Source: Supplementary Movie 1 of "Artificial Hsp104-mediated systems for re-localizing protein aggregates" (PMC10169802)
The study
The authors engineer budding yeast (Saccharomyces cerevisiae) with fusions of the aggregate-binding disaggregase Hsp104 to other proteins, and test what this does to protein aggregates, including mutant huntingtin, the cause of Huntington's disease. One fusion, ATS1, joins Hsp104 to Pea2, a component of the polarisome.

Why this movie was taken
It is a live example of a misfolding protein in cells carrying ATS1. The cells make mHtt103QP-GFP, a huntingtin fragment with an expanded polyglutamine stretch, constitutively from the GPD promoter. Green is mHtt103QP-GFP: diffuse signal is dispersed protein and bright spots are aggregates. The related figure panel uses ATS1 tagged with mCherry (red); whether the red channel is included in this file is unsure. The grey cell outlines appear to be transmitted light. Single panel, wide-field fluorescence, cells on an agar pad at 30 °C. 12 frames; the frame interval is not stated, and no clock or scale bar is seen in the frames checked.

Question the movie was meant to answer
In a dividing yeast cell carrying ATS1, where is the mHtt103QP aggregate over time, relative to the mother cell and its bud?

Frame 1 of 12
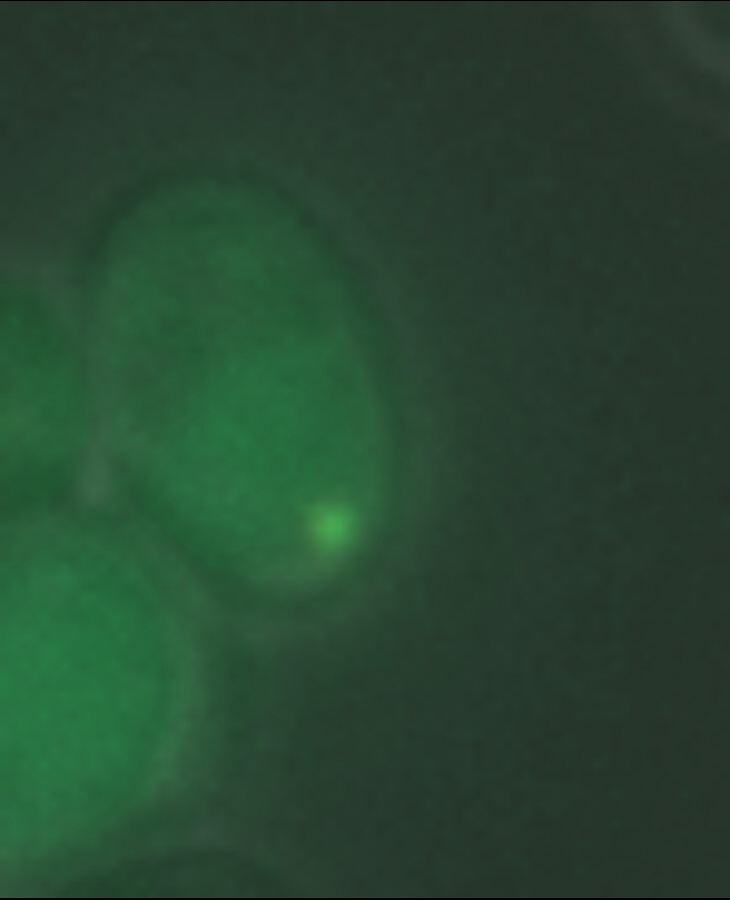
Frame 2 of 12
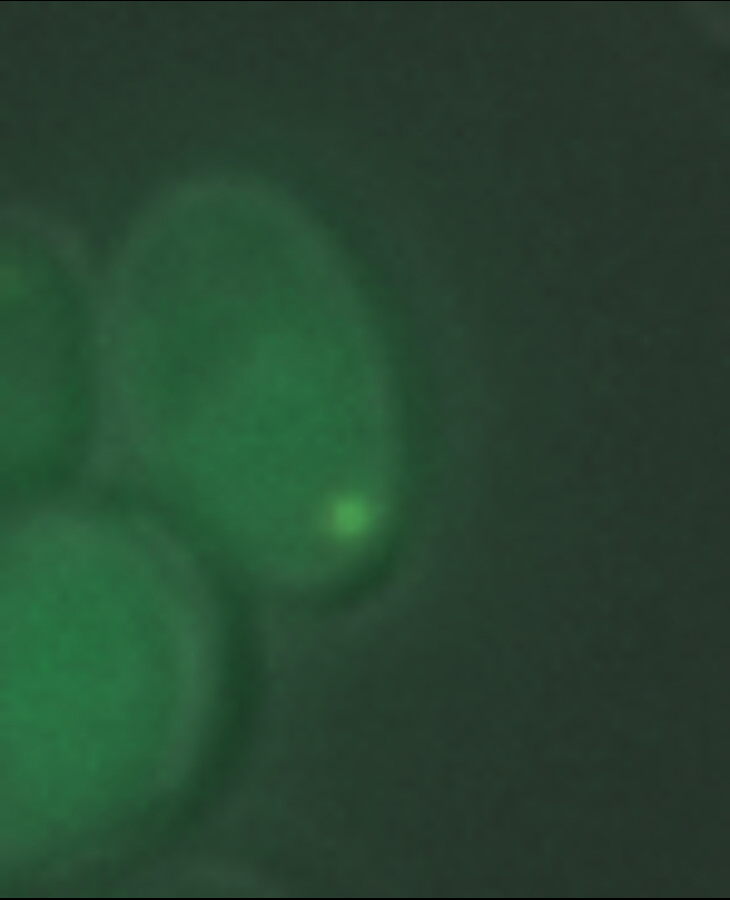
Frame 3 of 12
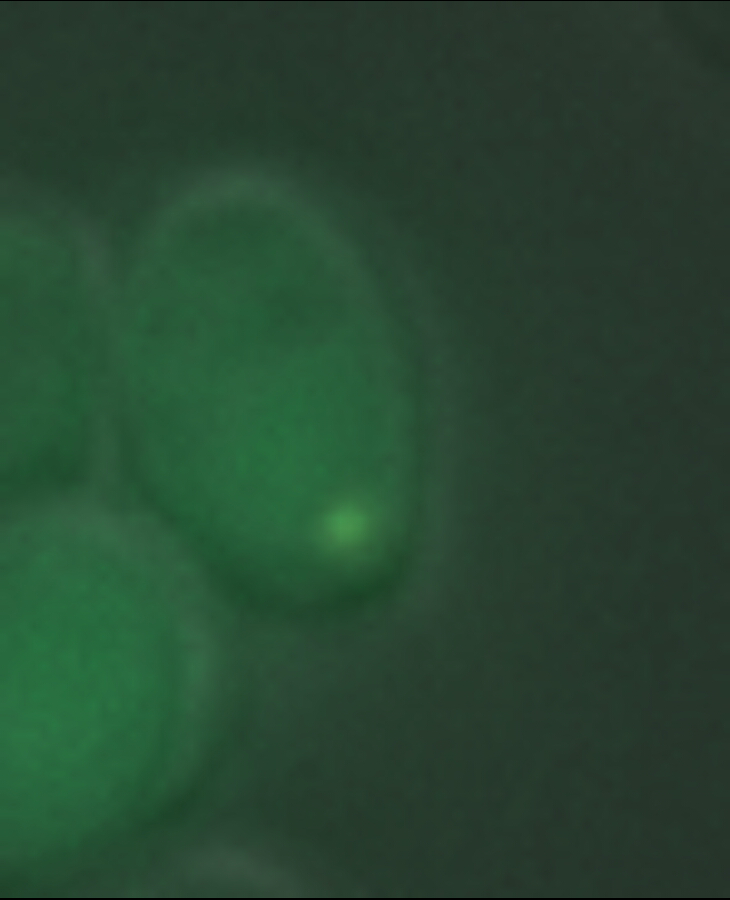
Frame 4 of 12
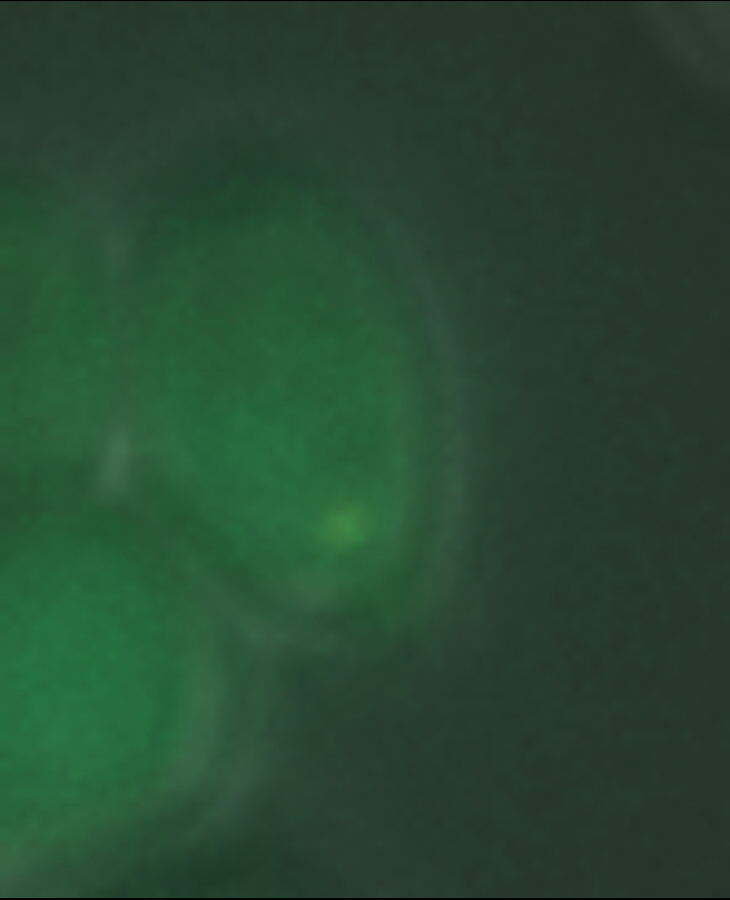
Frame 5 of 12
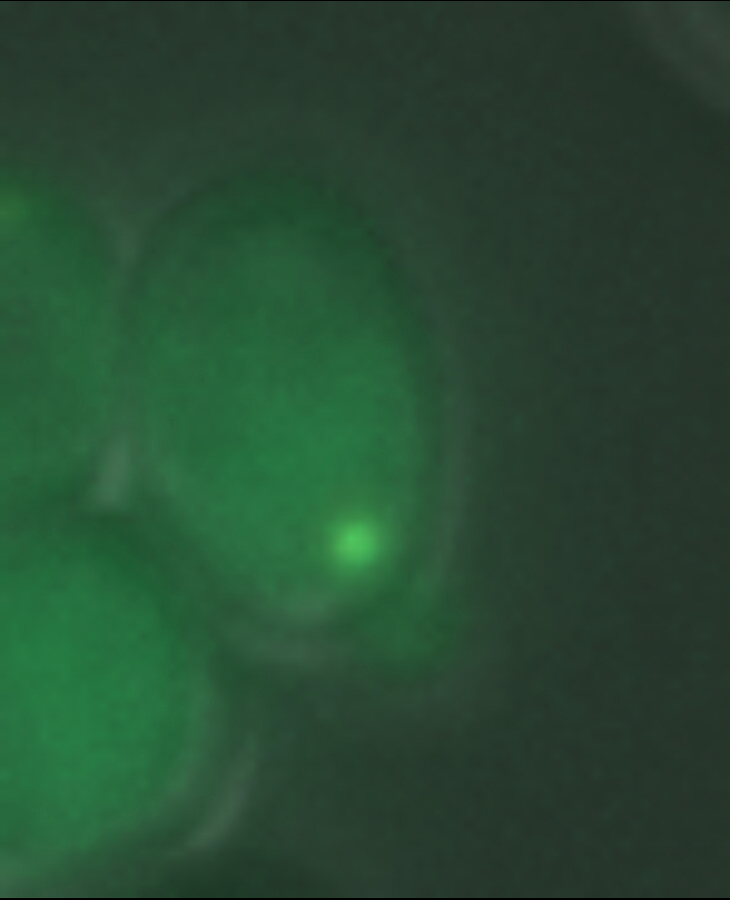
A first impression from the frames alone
The aggregate switches from confined in the mother to mobile in the bud, then settles again. Seen in frames: from frame 1 to 8 the aggregate stays at one end of the mother and makes only small shifts. It reaches the bud base in frame 9, is inside the bud in frame 10, lies deep in the distal half in frame 11, and moves little in frame 12. Established knowledge: a bud usually takes roughly an hour or more to grow, so an interval of several minutes is plausible although unstated. Inference: over such an interval a crossing of this length needs no motor, so the long immobility is more surprising than the two large steps. The biological event may be release from a mother-side constraint, not a sudden start of transport. One trajectory cannot exclude a random walk.

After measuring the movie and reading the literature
Clump waits beside growing bud, then enters quickly
In the one yeast cell that could be followed, a huntingtin clump that carried the engineered carrier protein throughout stayed almost still beside the place where the bud formed for about 40 minutes, then moved through the neck to the far end of the bud in about 10 minutes, much as natural yeast RNA granules were already known to do.

What cannot be tested comes first: there is one movie, one complete trajectory, no movie without ATS1, no actin, Myo2 or neck marker, and about five minutes between frames. Cause is therefore inference.

What is seen, in 1 of 1 cell, is clear. I tracked the mutant huntingtin inclusion by Gaussian fitting in the frame of the mother. Steps over frames 1-9 are 7-21 pixels; the next two are 94 and 125 pixels on one heading; the last is 37. Raw tracks agree. Figure 1j appears to be the same cell rotated by about 42 degrees at 5-minute spacing. On that inference the aggregate stayed within about 0.9 µm of its later entry point for 40 minutes, then travelled about 3.5 µm in 10. Settling is weak in the movie but Figure 1j shows it distal at 15 and 20 minutes.

ATS1-mCherry is in the file: cytoplasm has green but almost no red, the spot has both, in all 12 frames. So ATS1 is there before a bud is visible, and its first arrival does not start the crossing. Accumulation might: integrated red rose from 69 to 109 and green from 148 to 274 by frame 9, mostly as focus changed, and then levelled off.

The bud emerges right beside the waiting inclusion. Given that ATS1 co-localises with Spa2, Myo2 and actin and fails with a Myo2 mutant, and that stills show ATS1 at necks, the likeliest reading, about even odds, is that the targeting machinery itself holds the cargo at the bud site. Against it, ATS1 inclusions at the image edge in 4 of 12 frames lie in very different places, so ATS1 inclusions may not always be parked.

The first reader's physical point mostly holds. Diffusion at the published 0.001 µm2/s never gave so still a phase in 4000 runs, but at 0.0001 it did in 18%, so a sluggish particle is not excluded. Steps in the bud need no motor. Release is not seen, and entry timing leaves room for an organelle-linked rival.

The nearest precedent is strong: yeast P-bodies hover near the bud site up to half an hour before the bud appears, then move one way into the daughter, both depending on a class V myosin. The source paper prints the crossing, not the wait. What remains new is one artificial inclusion showing the same sequence: a new case of a known kind. Fast imaging with Myo2 and septin markers, with and without ATS1, would decide.

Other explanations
(1) Passive tether to a mother organelle, unrelated to ATS1, then release and diffusion (about 20%). For: natural inclusions can be tethered, and many are stationary. Against: position beside the bud site, ATS1 on it from frame 1. No organelle marker, so untested. (2) Passenger on an entering organelle such as nucleus or vacuole (about 12%). For: entry about 25-30 min after bud emergence, between published vacuole/mitochondrion (10-20 min) and nucleus (about 40 min) timings. Untested. (3) Low mobility, size, or unseen excursions between 5-min frames (about 16%). For: D at or below 1e-4 gives the quiet phase by chance. Against: apparent D would rise about 40-fold on entry. (4) Focus, drift or registration artefact (about 2%): raw and registered tracks agree.

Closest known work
Nearest: PMC4053424 (opened). P-bodies hover in slowed, constrained motion near the bud site up to half an hour before the bud is visible, dependent on Myo4/She2, then move one way into the daughter in 70% of cells (n = 61). Same: pre-bud parking and one-way entry of a cytoplasmic granule. Differs: native granule, Myo4 not Myo2, low glucose, many cells. Left as new: only that one artificial ATS1-mHtt inclusion shows the same sequence. PMC4117435 (opened): Htt103Q foci co-localise with Myo2, calmodulin and actin; many Hsp104 aggregates stationary, others ballistic; differs: natural aggregates kept in the mother. PMC4347614 (opened): passive-partition model, D = 0.001 µm2/s. PMC8627559 (opened): timetable of organelle entry. PMC4635334 (opened): cites neck geometry, mitochondrial tethering, retrograde transport. PMC9010424 (not opened; abstract): Mmr1 breakdown unloads mitochondria from Myo2 in the bud.

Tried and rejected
Ellipse fits of the mother were unreliable in f1-5 and rotation-enabled registration gave spurious angles up to 0.14 rad; translation-only and raw steps are quoted. Red as display bleed or white scattering rejected: blue/green is alike in spot and cytoplasm (about 0.36), red/green about 0 in cytoplasm and about 0.4 or more in the spot. First arrival of ATS1 as trigger rejected, since red is present in f1; accumulation of ATS1 or mHtt as trigger NOT rejected. Distal-bud patch kept only as a lead near the unmixing noise. The neighbour was tried as a second case: visible in only 4 of 12 frames, at the edge, in changing places, so it neither repeats nor cleanly refutes the pattern.

